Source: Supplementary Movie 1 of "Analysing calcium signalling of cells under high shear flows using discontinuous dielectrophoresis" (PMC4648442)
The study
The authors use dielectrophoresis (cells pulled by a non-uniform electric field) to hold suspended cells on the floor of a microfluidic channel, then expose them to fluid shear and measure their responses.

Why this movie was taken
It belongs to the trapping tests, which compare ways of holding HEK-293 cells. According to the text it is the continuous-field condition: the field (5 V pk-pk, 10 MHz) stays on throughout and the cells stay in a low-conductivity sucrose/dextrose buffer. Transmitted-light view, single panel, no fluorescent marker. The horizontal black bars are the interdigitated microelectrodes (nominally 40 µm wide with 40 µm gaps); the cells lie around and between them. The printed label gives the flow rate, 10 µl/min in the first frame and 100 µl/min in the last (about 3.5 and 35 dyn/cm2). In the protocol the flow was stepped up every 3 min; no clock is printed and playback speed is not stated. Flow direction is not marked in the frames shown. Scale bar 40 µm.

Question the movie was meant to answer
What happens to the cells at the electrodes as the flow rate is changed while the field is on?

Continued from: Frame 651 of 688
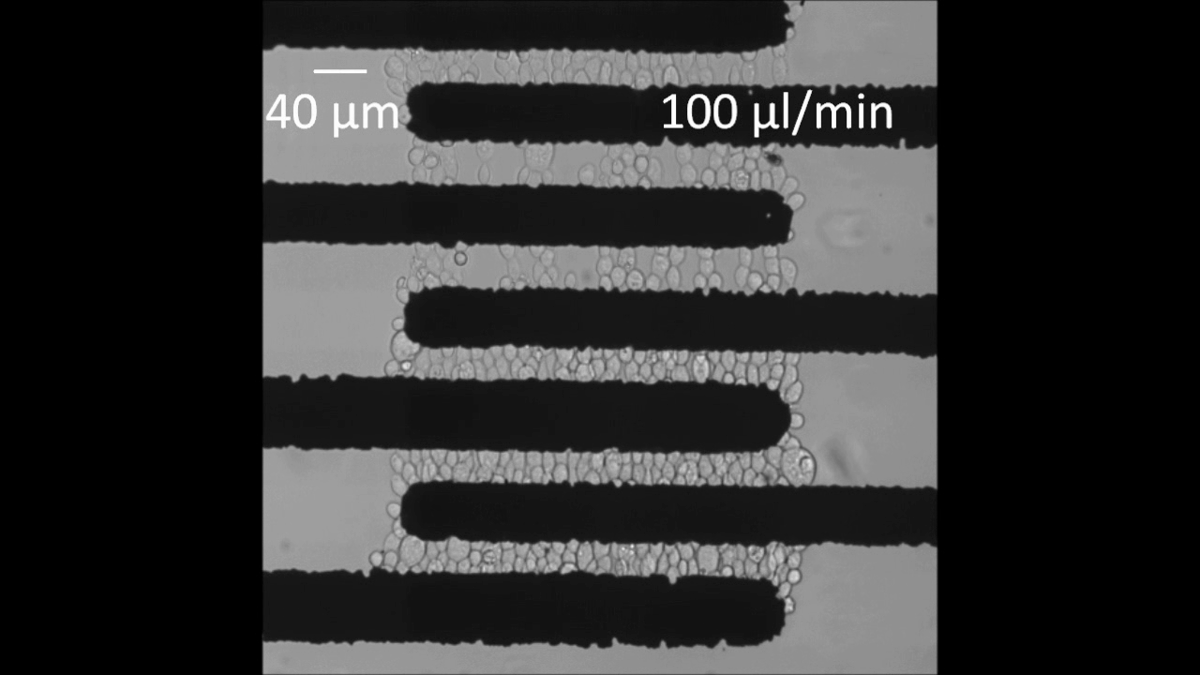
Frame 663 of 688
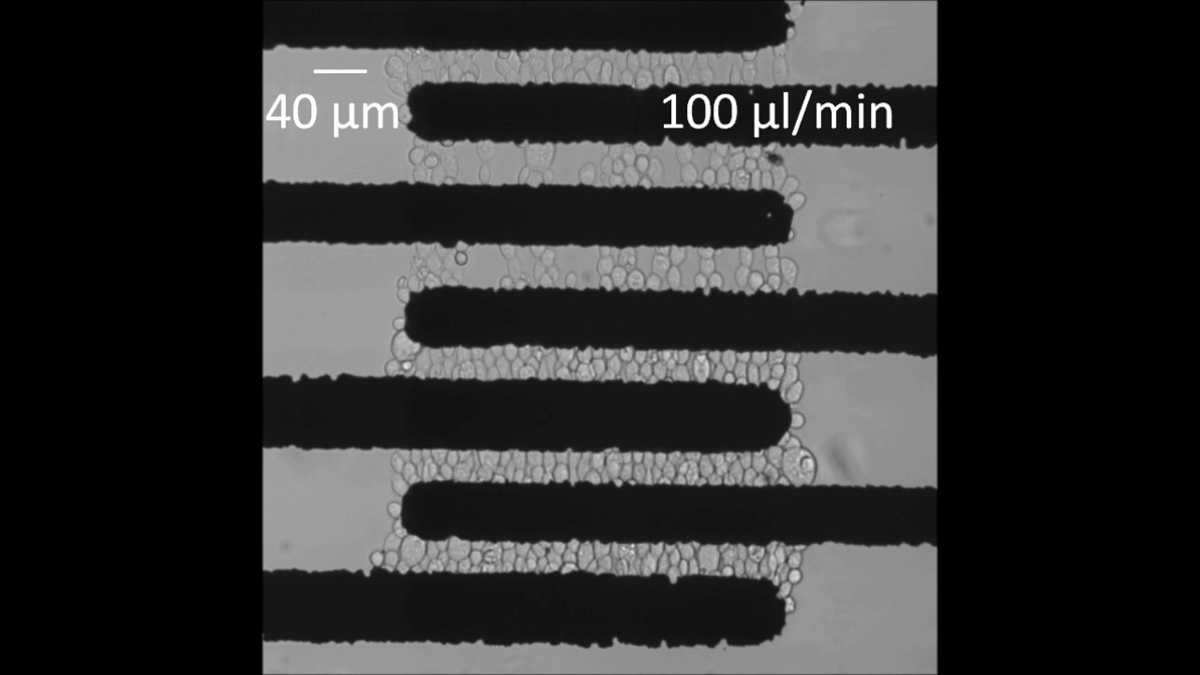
The HEK-293 cells do not visibly respond further at about 35 dyn/cm2. None clearly leaves, arrives or slides, and cells and electrodes again shift together only very slightly, as image movement. The outermost cells at the left-hand end of the lowest gap, which project beyond the packed row and have few neighbours to shelter them, also keep their contacts.

Bright specks inside several lowest-gap cells stay in about the same places relative to their cell borders. This argues against the cells slowly rolling in place, as loosely held cells might under shear, and fits bodies held in a fixed orientation by the field and their neighbours. Rotation through whole turns between frames is unlikely but cannot be strictly excluded. The borders between packed cells neither open nor slip, so there is still no visible mechanical failure, although internal signalling remains unseen.

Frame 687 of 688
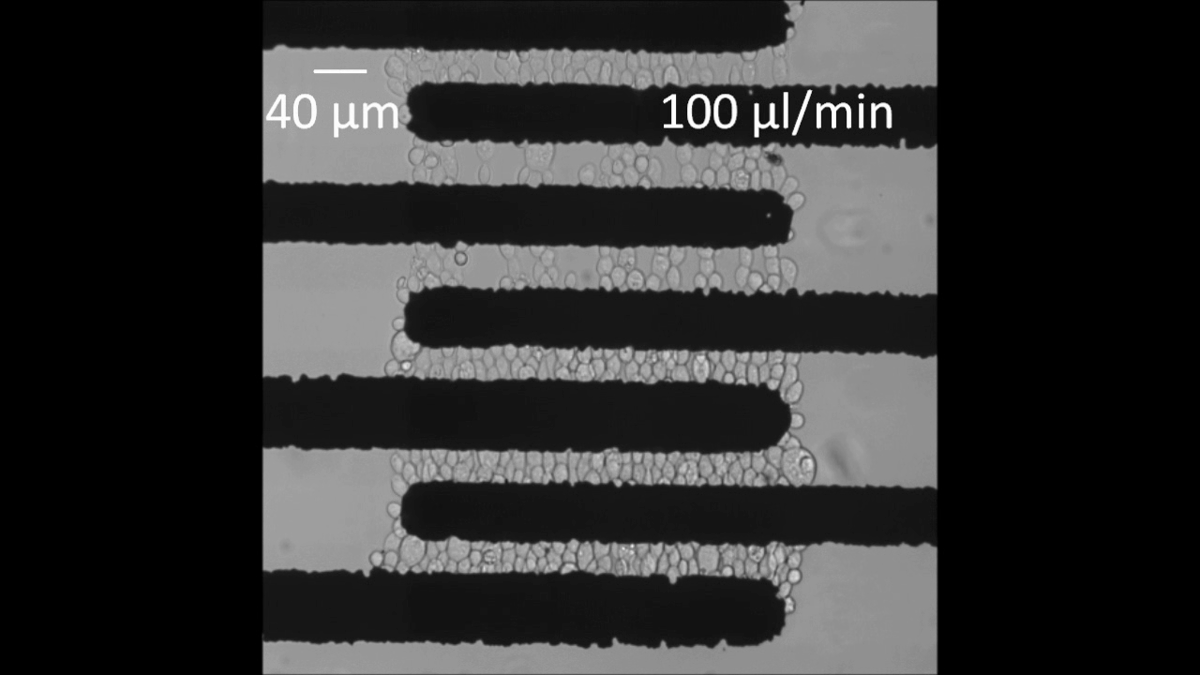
The movie ends with the HEK-293 cells still held at about 35 dyn/cm2. None leaves, arrives or slides in these frames, and the packed rows, thin third-gap chains and exposed tip cells keep their sites, at ten times the starting flow. Only one settled cell was seen to wash off during this step.

Across the run, most gains, losses and rearrangements fall in the cuts between flow rates, where minutes may have passed unseen, so their clustering there need not mean that cells respond only at the moment flow changes. What does scale with flow is displacement. The dark clump ends about 12 µm, and the small round cell about 5 µm, farther downstream than where each was first seen, moving at the cuts and staying fixed between them. That fits each cell finding a new balance between electrical pull, contacts and a larger drag. Full detachment was not reached for most cells.

The tapered lone cells in the first gap keep their form, with no clear blebbing or rupture. With no field-off comparison in this movie, electrical hold cannot be fully separated from adhesion, and retention does not show normal physiology in this ion-poor buffer.

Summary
HEK-293 cells in a poorly conducting sugar buffer are expected to polarise strongly at 10 MHz and move to the high field at electrode edges (positive dielectrophoresis). Polarised neighbours then attract end to end, which fits the chains and packed rows across the gaps; field-aligned chains are also reported for other cells on other electrodes (PMC4094478). The hold must exceed fluid drag, while membrane and cortex resist electrical and fluid stress.

Cells were already trapped at 10 µl/min (frames 91–209). Suspended cells streaking past show that flow crosses the electrodes at right angles, from the lowest to the uppermost. The trap gained cells at 20 µl/min (from 211; one is seen to stop at 239–241), 40 µl/min (from 331) and 60 µl/min (by 451). Most stayed at 100 µl/min (571–687), about 35 dyn/cm2, where one cell washed off (635). Loosely seated bodies shifted downstream at the steps from 331 on and stayed still between them. Each recorded step is 120 frames separated by a cut. Passing cells moved about 57 and 113 µm per frame at 10 and 20 µl/min, so each clip probably lasts seconds and most of each 3 min step is unseen. No rupture or clear blebbing was seen, but viability and signalling were not visible.

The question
With the field on, most HEK-293 cells stay at the electrodes through a tenfold rise in flow, and new cells are captured. Frames 91, 311, 453, 569 and 687 show this: packed rows, thin third-gap chains and tip cells persist. Losses are few and affect exposed cells: bright cells by the fourth gap and at the left end of the third (present at 329, absent at 331), one at the first gap's left tip (449, 451), and the outermost cell of the fifth gap, seen leaving downstream at 635. Passing cells are not always kept: one slowed at an electrode tip at 307–311 and was gone by 313.

The movie answers clearly for retention up to 100 µl/min, but only partly for the process, because cuts hide most changes and the opaque electrodes hide cells lying on them. It has no field-off control. In the companion HEK-293 movie titled discontinuous dielectrophoresis in low-conductivity buffer, few cells remain at 40 µl/min and almost none at 60, which supports the field as the main hold here. A third movie, with discontinuous field and HEPES in the title, keeps many round cells to 100 µl/min, so adhesion can hold these cells under other conditions. The detachment limit was not reached for most cells.

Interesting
1. Some first-gap cells on the lower, upstream edge change across the run. One domed cell protrudes from about 6 µm at 91 to about 15 µm at 687, growing at the cuts and not between them; a neighbouring lone cell goes from round-topped to pointed. Shape was steady only within clips. Flow and field both act along this direction, so the cell may be dragged out from over the opaque electrode edge, may yield slowly, or both. Confidence is high for the protrusion, moderate for the pointed shape because focus changed, and low for the cause. Hold flow constant while varying voltage, with membrane and actin labels.

2. A small cell in the third gap stays round from 91 to 687 while neighbours are elongated, and moves about 5 µm downstream against its neighbour. It may be stiffer, non-viable or in a weaker field. Cells in the two discontinuous-field HEK-293 movies are mostly round, which supports electrical stretching of its neighbours; leukaemia cells also elongate along such fields (PMC5381122). Confidence is high for the shape, low for the cause. Test with viability dye and single-cell stiffness measurements.

3. A bright, round cell over the first gap at 311 appears to fit between neighbours by 453, suggesting settling into one layer, probably with the flow pushing it to the downstream edge. Confidence is moderate. Track labelled cells in three dimensions without cuts.

